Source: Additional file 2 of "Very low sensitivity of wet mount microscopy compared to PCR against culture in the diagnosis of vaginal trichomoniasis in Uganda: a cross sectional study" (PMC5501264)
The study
The authors took three high vaginal swabs from each of 150 women with symptoms at a sexually transmitted diseases clinic in Kampala, and tested them for the parasite Trichomonas vaginalis by wet mount microscopy, in-house PCR and culture, with culture as the reference.

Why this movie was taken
It illustrates how the culture test is read. A swab was inoculated into an InPouch TV culture chamber, kept upright at 37 °C for up to 7 days, and its upper chamber examined by microscope on days 1, 2, 3, 5 and 7. The movie is a single view at 400×; no fluorescent marker or stain is mentioned. The lit field is a small bright disc on black, in a different place in the first and last frames; it may have been filmed through an eyepiece, but the paper does not say. Patient, culture day, frame interval and scale are not given, there is no clock or scale bar, and many frames are repeats.

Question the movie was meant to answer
What can be seen inside the culture chamber at this magnification, and does anything in it move by itself?

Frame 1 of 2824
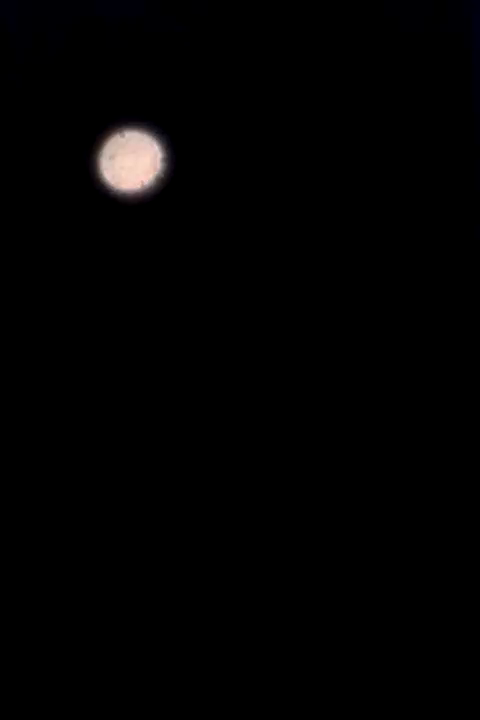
The system is a vaginal swab sample living in a sealed pouch of nutrient medium at 37 °C, where any Trichomonas vaginalis present could multiply. The swab also carries shed epithelial cells, white blood cells, bacteria and sometimes yeast. From other work, T. vaginalis is a pear-shaped, single-celled flagellate about 10 µm long, close to a white cell in size. Four anterior flagella and a fifth along an undulating membrane give it a jerky, tumbling swim, while its hydrogenosomes make ATP without oxygen, so it can thrive in a low-oxygen pouch. White and epithelial cells have no swimming machinery, so self-driven movement is the main sign the culture reader looks for. The test is whether any body changes place or shape independently of its neighbours, rather than drifting with the fluid or with the whole view.

At this moment the chamber holds only a few small dark bodies, two near the edge of the lit field and a fainter one inside it, with faint mottling between them. They could be parasites, host cells, clumps or debris, and some might be dirt in the optics; no flagella or nuclei are resolved. A single frame cannot show motility, so the culture cannot yet be called positive or negative.

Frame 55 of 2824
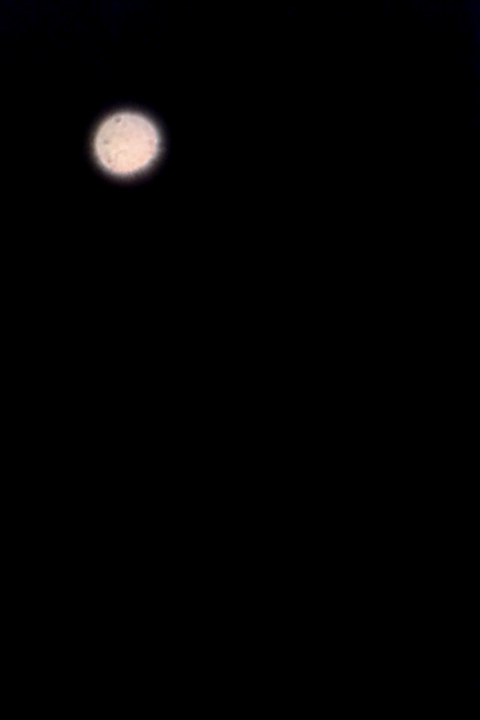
The chamber carries a first visitor right across the field, while its settled contents stay put. A bright, refractile body appears beside the upper mark at frame 11, is near mid-field at 16 and close to the opposite rim at 21, and has gone by 26. Its path is nearly straight, at about a quarter of the field's width every five frames, so this is a real travelling body and not a glint. A trichomonad driven by its flagella could do this, but a white cell or other host cell carried by moving fluid would look the same, and one crossing cannot separate the two. No flagella are resolved.

The upper and left marks keep nearly the same spacing while the whole lit field wanders, so they are probably settled cells, debris or dirt in the optics. The lower-right body slips behind the rim along with a small shift of the view, so its loss need not mean it swam. Small marks at the lower left become clearer later, perhaps through a change of focus. The culture remains uncalled.

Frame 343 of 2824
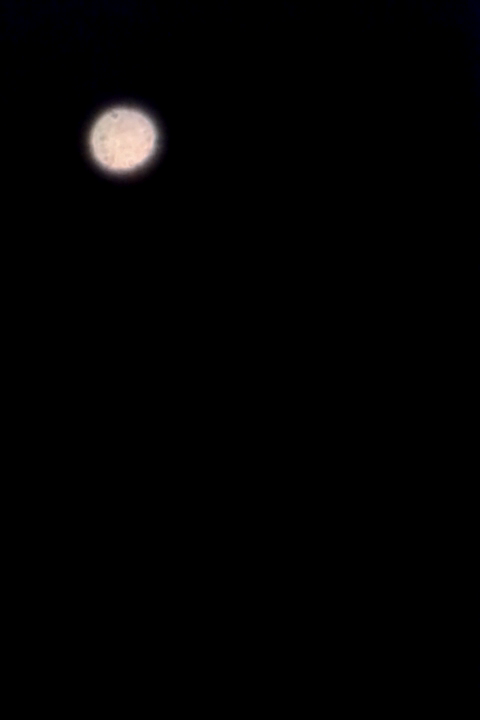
The chamber contents keep crossing the field, all along nearly the same slanting line, which points to cells carried by a common drift more than to trichomonads steering themselves. A broad, blurred body passes from over the left mark to the lower-right rim between frames 101 and 116. A dark body and a very bright one cross together from 161 to 181, a bright, rounded one from 201 to 216, and a compact dark one moves from the upper mark to the right rim from 291 to 301. Each covers about a quarter of the field's width in five frames, as the first bright visitor did, without stopping or turning back.

The upper, left and lower-left marks hold their arrangement, so the travel is not wander of the view. A cell can look bright or dark depending on its depth and orientation, so these may be similar bodies. From other work, trichomonads mix nearly straight swimming with abrupt large reorientations (PMC8630684), and none is seen here. Live parasites could still be among the cells being carried, or the pouch itself could be sliding past the optics.

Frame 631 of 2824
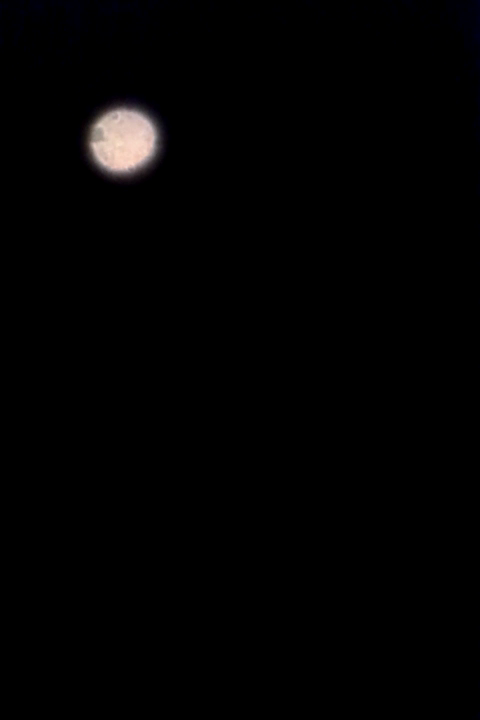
The chamber contents pass in bursts, and bodies of different look and depth travel together, as cells and debris borne by one current would. Bright and dark bodies skirt the upper right from frame 351 to 381. A blurred dark body, then a touching dark and bright pair, cross from the upper left to the right rim between 431 and 451, the pair staying together all the way. An angular body goes from the left mark to the lower-right rim from 466 to 486, changing from dark to very bright, and two broad blurred ones follow by 516. After a clear spell, a thin bright streak crosses from 611 to 626, and a large dark body is entering at the left rim at 631.

Sharp and blurred bodies alike move rightward and downward with similar strides while the steady marks reappear in place behind them. Several trichomonads choosing the same course at once is unlikely, so drift of host cells, parasites or both is favoured. The change from dark to bright could be turning in the flow or a change of depth. No flagella are resolved.

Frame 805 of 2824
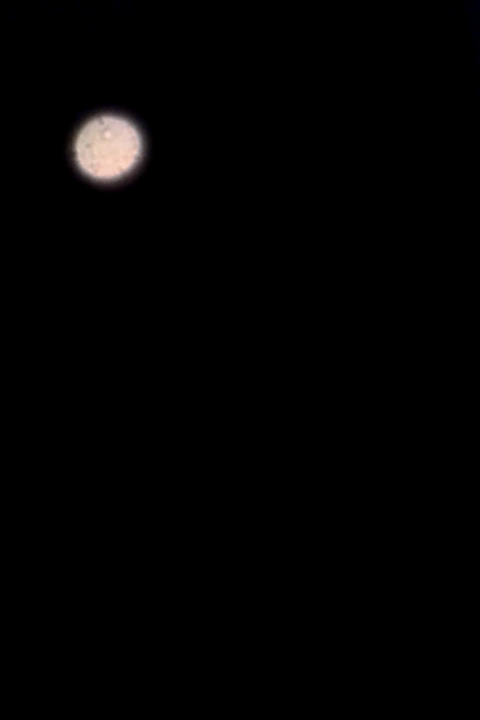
The chamber's brief visitors can be followed here as one procession, each crossing in the same sense as those before, which fits cells carried by drift rather than trichomonads swimming independently. The dark body at the left rim becomes a well-outlined dark disc that reaches the lower rim by frame 646. A small bright body follows from 651 to 661 and leaves at the right rim at 666. Another, slightly elongated, passes low in the field from 706 to 721 while a grey smudge slides along the upper right. Three dark bodies, arriving from 721, cross together and leave by 746. A broad grey one passes from 786 to 796, and a rounder, fainter bright body enters beside the upper mark at 801 and is just below it by 806.

The bodies take different lanes and depths but none reverses or stops. The scattered positions are points along shared paths, so their scatter is no evidence for self-driven movement. Elongated and round forms could be one kind of cell seen at different angles. Without a scale they cannot be matched to parasite size, and no flagella are seen.

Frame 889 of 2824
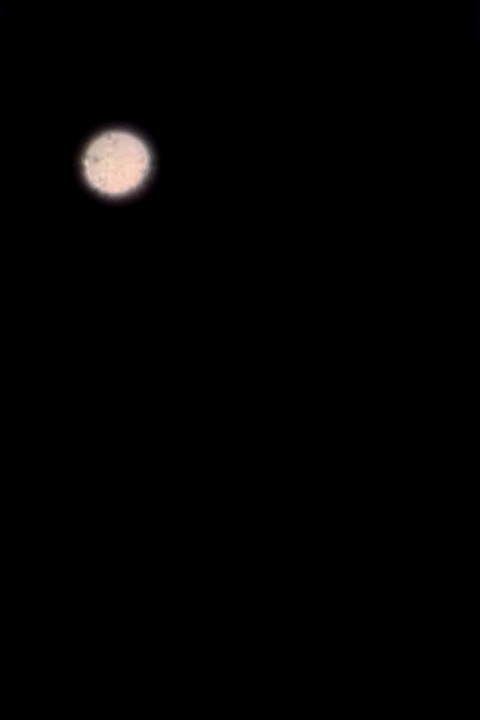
The chamber still delivers bright bodies one at a time along the common direction, and one has a shape that would suit a trichomonad. The rounded body below the upper mark drifts on to the right rim by frame 816 and is gone by 821. A body with a dark edge enters at the left rim at 836. At 846 it is compact and very bright, blunt above and tapering below; at 851 it is rounder, and it leaves at the lower-right rim at 856. At 886 to 889 another bright body enters at the left rim.

The taper could be the pear-shaped cell of T. vaginalis seen side-on, but the outline changed within five frames, and a folded host cell or angular debris turning in the fluid could look similar. Its strong brightness probably means a refractile cell near the right height to focus light. The whole passage is now seen, and it matches the speed and direction of the other visitors while the fixed marks hold their places. The path therefore favours drift, and only the shape is left to suggest a parasite.

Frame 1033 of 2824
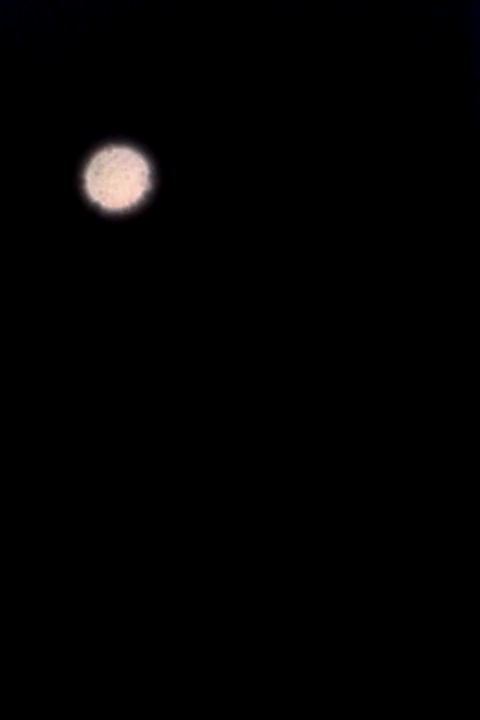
The chamber carries several more bodies on the same course, and their changing looks fit cells turning or passing through focus as they drift. The bright body from the left rim crosses below the left mark and nears the lower-right rim by frame 906. An elongated bright one enters at 916 to 921 and turns from slanted to nearly upright by 931, and the thin streak at the rim at 936 is its departure. A rounded dark body crosses from the upper left to the right rim between 946 and 966, with a fainter one following, and an oval, outlined one skirts the upper right from 971 to 981.

From 1006 to 1026 a dark body and a bright one behind it cross together to the right rim, and the dark one pales on the way. They could be two cells touching or two carried in the same stream. The left mark also softens, perhaps from a focus change.

The elongated body's steady rotation is no sign of active tumbling, because shear turns passive objects too. No body turns back or leaves the shared direction, and no flagella are resolved.

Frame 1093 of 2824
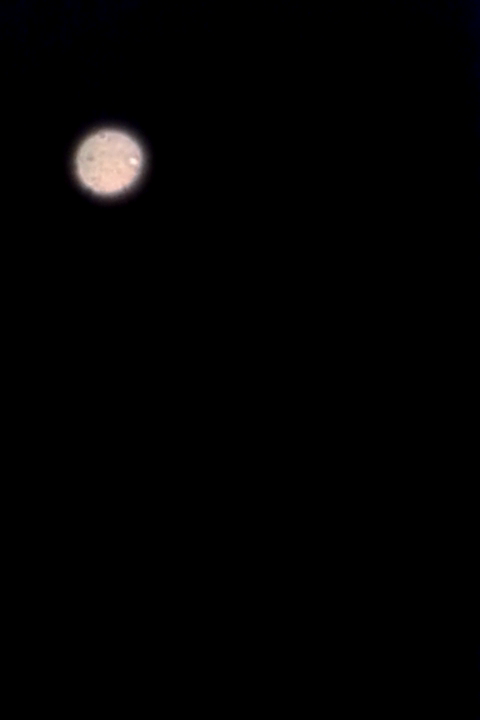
The chamber stays free of visitors until about frame 1053, then two bodies drift through in quick succession. A rounded dark one with a bright rim passes along the upper right from 1056 to 1066. It is one of the clearest cell-like outlines so far, probably a cell slightly out of focus. A bright oval enters left of the upper mark at 1076, is just below that mark at 1081, and reaches the right rim by 1091 to 1093, tilting slightly on the way.

The oval is one cell, since it is seen midway at 1086, and it crosses about half the field in ten frames while the fixed marks hold their places. Its stride and direction are almost those of earlier bright visitors, whatever their look or depth. Trichomonads would be expected to differ in speed and heading and to change course abruptly, so being carried explains the path better than flagellar swimming. A white cell in a current could also look round and haloed, and a live parasite could ride the same current, so the culture cannot be called from this.

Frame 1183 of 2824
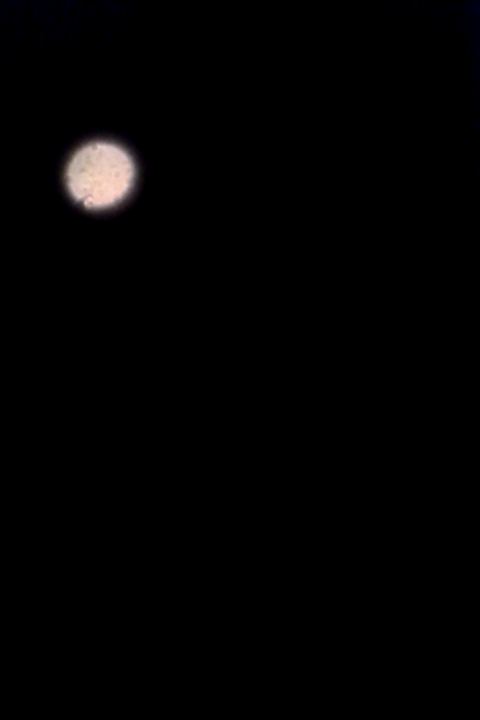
Traffic in the chamber shifts to the lower-left edge of the field, where several bodies clip the rim on the common course. The bright oval leaves the right rim by frame 1101. A dark body and a bright one appear together at the lower-left rim at 1106, slide along it, and leave at the bottom by 1121. The interior is then clear to 1156. A small bright bump passes along the same edge at 1161 to 1166. At 1176 a dark body enters beside the notch, and at 1181 to 1183 it is a rounded, outlined body with a bright interior and a darker spot.

The notch stays in place throughout, so it is probably a settled cell or debris, or part of the optics. The bump had left before the outlined body arrived, so they are separate visitors and not one cell lingering. The outlined body is probably a cell near focus, but the spot cannot be called a nucleus and a white cell could look the same. The quiet spell shows that cells are carried in irregularly; it says nothing for swimming.

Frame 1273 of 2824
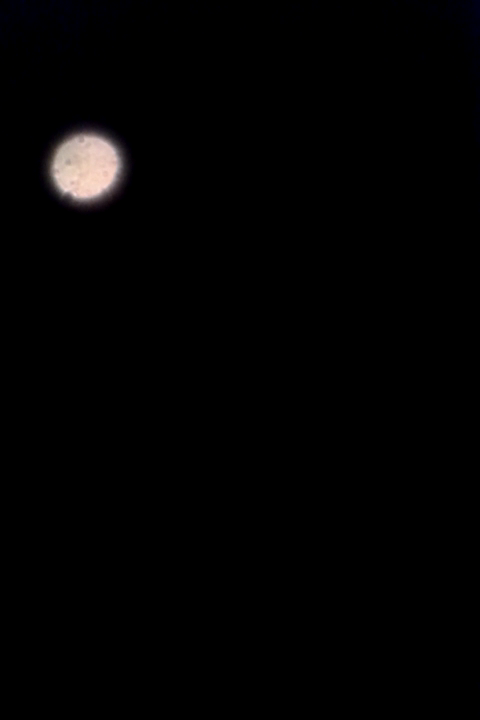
The lower-left edge of the field sees two cell-like bodies carried past the notch on the same course. The rounded body beside the notch has moved on to the bottom rim by frame 1186 and is gone by 1191. Another, oval with a dark outline and pale inside, enters just above the notch at 1241, is beyond it at 1246 and leaves at the bottom rim at 1251. It came in from the upstream side, so it is a new arrival and not the first cell returning.

Between these, a dark smudge moves along the upper-right edge from 1216 to 1226, probably a cell out of focus, in the same sense. The notch itself stays in place to 1273 as the view wanders, so it is probably fixed debris or part of the optics. A grey haze near the left mark comes and goes, and the mark sharpens by 1273 without moving, which fits a small focus change. Flagella and changes of course remain unseen, so drift explains these passages and swimming need not.

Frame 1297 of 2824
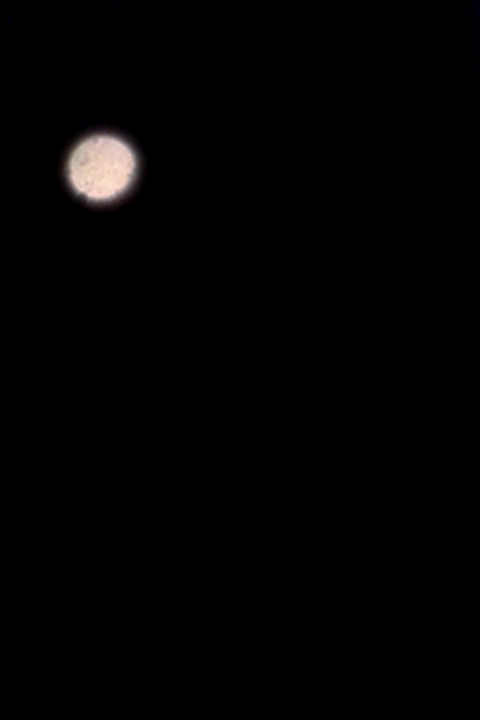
The chamber shows no clear swimmer over this stretch, even though the views are only four to eight frames apart, so any trichomonads here are probably outside the small field or away from the focal depth. The main change is at the left mark, which is compact at frames 1273 and 1277, softens at 1281, and by 1289 has a broader grey smudge beside it that is still there at 1297.

A blurred cell could have drifted or swum over the mark and lingered. A focus change is at least as likely, because the upper mark also softens by 1297 while faint ring-like grains show elsewhere in the field. Those grains could be small debris, bacteria or yeast in the medium, but they are too poorly resolved to identify. The upper and left marks and the notch keep their arrangement as the view wanders, so this interval adds no new evidence of self-driven movement and does not weaken the earlier sightings.

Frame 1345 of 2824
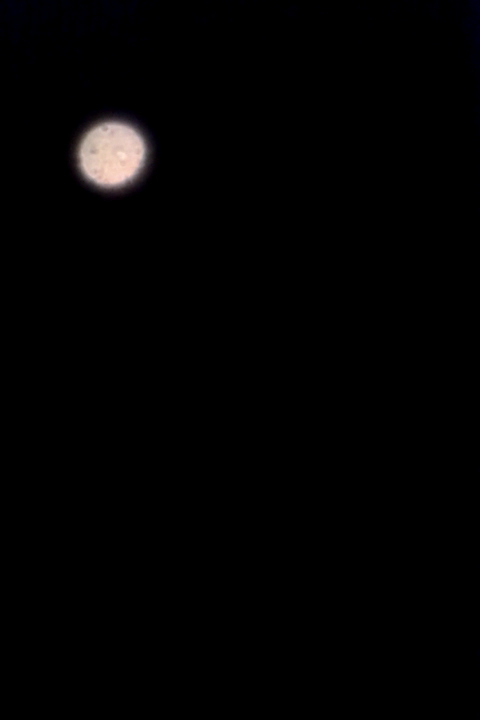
The chamber's traffic resumes, and two kinds of visitor can be followed along the common course. At frame 1311 a blurred dark body enters at the left rim and another lies under the upper mark. They move in step through 1316, one reaching the centre and the other the right rim at 1321; the first is near the lower-right rim at 1326. A bright, refractile body then appears above the left mark at 1336, is below the upper mark at 1341 and lies right of centre at 1345 to 1346. These are continuous paths, rightward and downward, with strides close to those of earlier visitors.

Two bodies in separate lanes moving in step, followed by a brighter one at nearly the same pace, are what a current would give and what independently steering trichomonads would not. The smudge at the left mark is still there at 1321, after the dark body has passed, and clears only later. It is therefore more likely a focus change than a cell that lingered. The notch is lost from view after 1321, possibly because a small shift hides it. Flagella remain unseen.

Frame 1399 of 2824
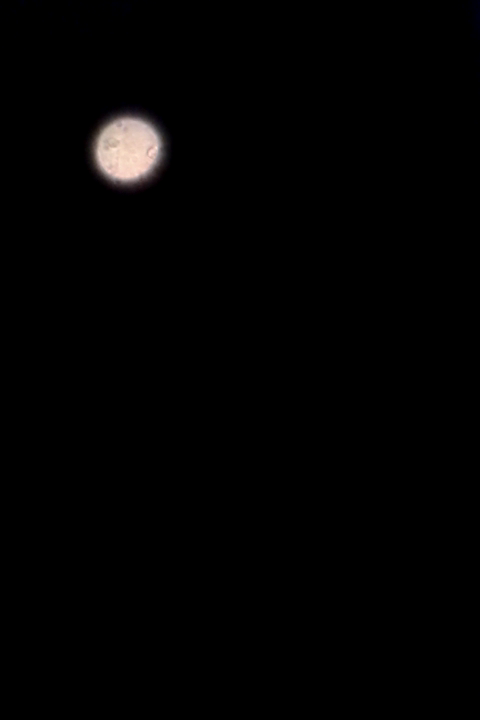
The chamber now shows full passages of well-outlined cells, and their shared course favours drift over swimming. The earlier bright body leaves at the right rim at frame 1351, just as another enters at the left rim. That one runs below the left mark through 1361 and 1366 and is near the bottom, right of centre, at 1371. It lengthens its stride as it crosses, from about a sixth to a fifth of the field's width per five frames, but keeps its direction.

A dark body at the upper-left rim at 1381 becomes an oval, outlined cell at 1386 to 1391 and a pale, bright-edged one at the right rim by 1399. It is one cell, followed throughout, and a similar dark one enters behind it at 1396 and lies beside the left mark by 1399.

The modest speed-up could come from flow differing across the chamber or with depth, so it need not be effort by the cell. Faint ring-like grains stay in place; if they are stuck or in the optics, they do not argue against flow. Neither cell turns or pauses, and flagella remain unseen.

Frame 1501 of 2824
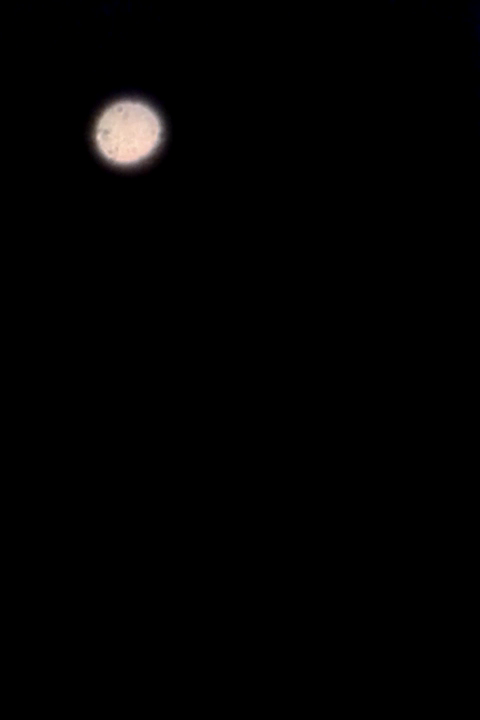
The chamber carries the cell beside the left mark all the way across, in the same direction as the others. The bright-edged body leaves the right rim after frame 1401. The outlined cell moves off the left mark by 1406, brightens at 1411 and is the very bright body near the right side at 1416, so one cell turned from dark and outlined to strongly refractile as it travelled. A new, blurred dark body enters at the left rim at 1411 and runs below the left mark to the bottom rim by 1426. A faint smudge crosses between 1426 and 1436.

The brightening could be a change of depth or of orientation in the flow. No cell stayed back or chose a different course, so these passages strengthen the case for drift. The field is then clear until 1496. A faint ring near the bottom keeps its place, so it is probably stuck debris or part of the optics. At 1501 a bright spot enters at the left rim beside the left mark, probably the edge of another refractile cell. Flagella remain unseen.

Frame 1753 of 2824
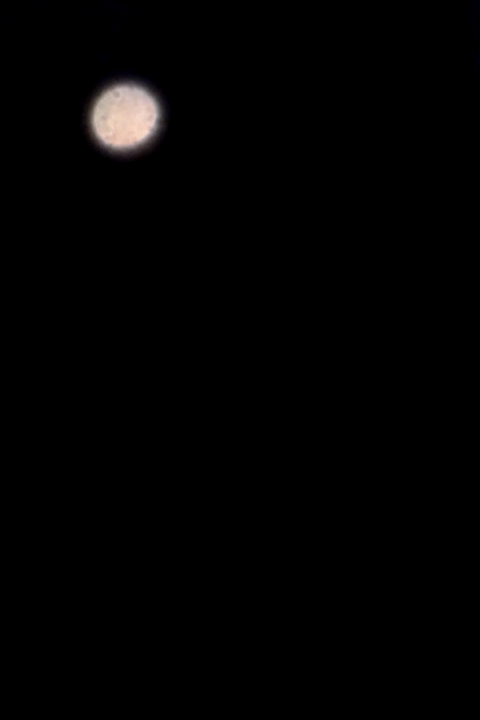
The chamber still receives bodies in bursts, up to four sharing the small field, all moving in the common sense. The bright spot at the left rim grows into a bright body that crosses below the left mark and leaves at the lower right by frame 1521. After a clear spell, another passes the left mark at 1586 to 1591. A dark body enters at the left rim at 1611 and reaches the bottom by 1626 to 1631. Meanwhile a small bright body crosses mid-field from 1626 to 1641, a grey smudge skirts the upper right, and a second dark, outlined body runs from the left rim at 1631 to the bottom by 1646. A very bright body follows the lower-left edge from 1676 to 1686. No clear visitor is seen from 1696 to 1751.

Bodies at different depths pass at once without crossing one another's direction, as cells in a stream would. Irregular supply explains the bursts. The left mark fades late while keeping its place, probably through a focus change, which could hide other cells. Nothing here shows self-driven movement.

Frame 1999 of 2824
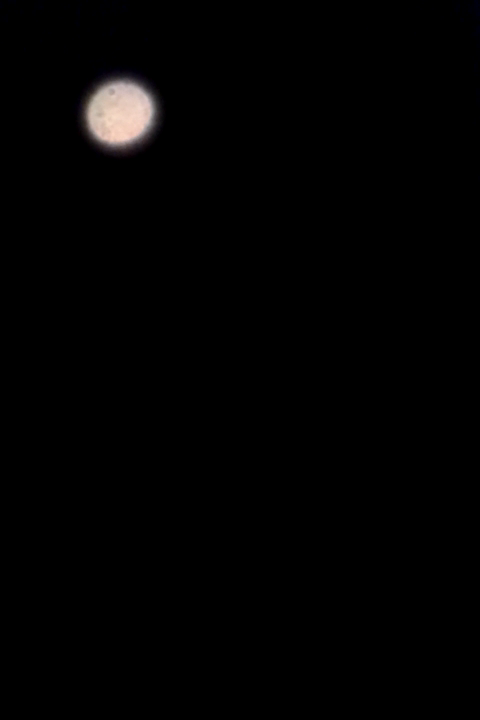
The chamber receives only sparse traffic over this stretch, and what passes still drifts in the common direction. A broad grey smudge enters at the upper left at frame 1776, crosses below the upper mark and fades into the right rim by 1796. It is probably a cell well out of focus. A small bright body clips the bottom-left edge at 1791 and is on the bottom rim at 1796. After 1801 the field is nearly empty for a long spell, apart from a faint grey patch at the upper right at 1861. A faint bright spot appears to the right of the upper mark at 1956 and has gone by 1961, too small and weak to call a cell. At 1986 a dark, outlined body appears at the lower-left edge and slides to the bottom rim by 1991.

The upper, left and lower-left marks keep their arrangement, and the left mark sharpens and fades, suggesting small focus changes. A separate faint mark near the right rim keeps its place and is probably fixed. Fewer passages mean fewer cells being carried through this plane, and do not show that cells slowed.

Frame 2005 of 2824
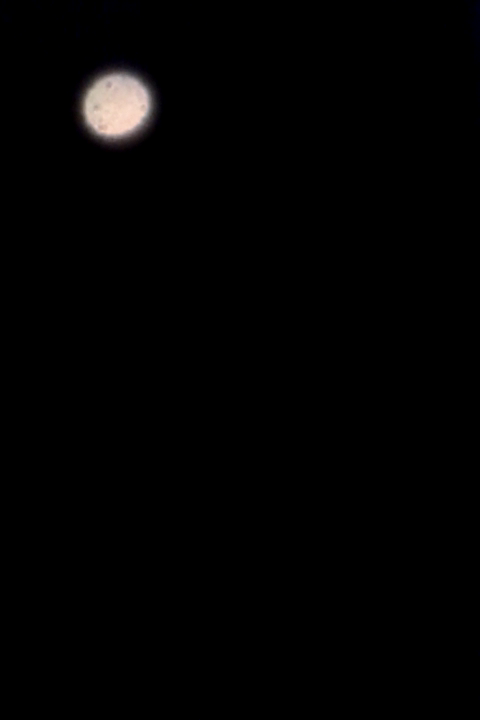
The chamber shows no clear swimmer in these six frames, so any trichomonads are probably outside the small field or away from the focal depth. The whole lit field shifts, but the upper and left marks travel with it and keep their spacing, as settled cells, debris or dirt in the optics would.

The lower-left marks become more distinct, and a small dark mark shows inside the right rim, where it was barely visible at frame 1999. Their sharpening together fits a small change of focus better than the separate arrival of cells. A faint mark has recurred near the right rim before, so this one is probably fixed material, although a cell drifting or swimming into that place cannot be excluded from so short a stretch. The interval adds nothing for self-driven movement and does not weaken the earlier sightings.

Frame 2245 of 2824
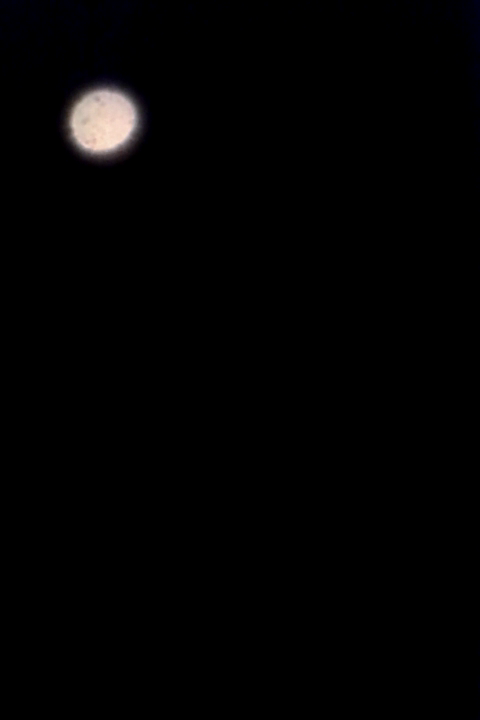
The chamber receives one clear pair of visitors and then mostly faint ones, all carried in the common direction. A dark edge appears at the upper rim at frame 2036. At 2041 a bright body lies beside the upper mark. By 2046 two bright, refractile bodies lie to the right of that mark, one nears the right rim at 2051, and they have left by 2056. The pair moves in step, as two cells in one stream would.

A faint smudge slides from near the left mark to the lower right between 2131 and 2146. A broader, darker one arrives at the left mark at 2166, lies at mid-field at 2176 and fades toward the right by 2186. These are probably cells well out of focus, and the second keeps the usual stride, about a fifth to a quarter of the field's width in five frames. The rate of drift has therefore barely changed since early in the movie.

A small dark mark below the upper mark stays near it through 2245, which suits stuck material or nearly still debris. No course change or flagella are seen, so swimming remains unshown.

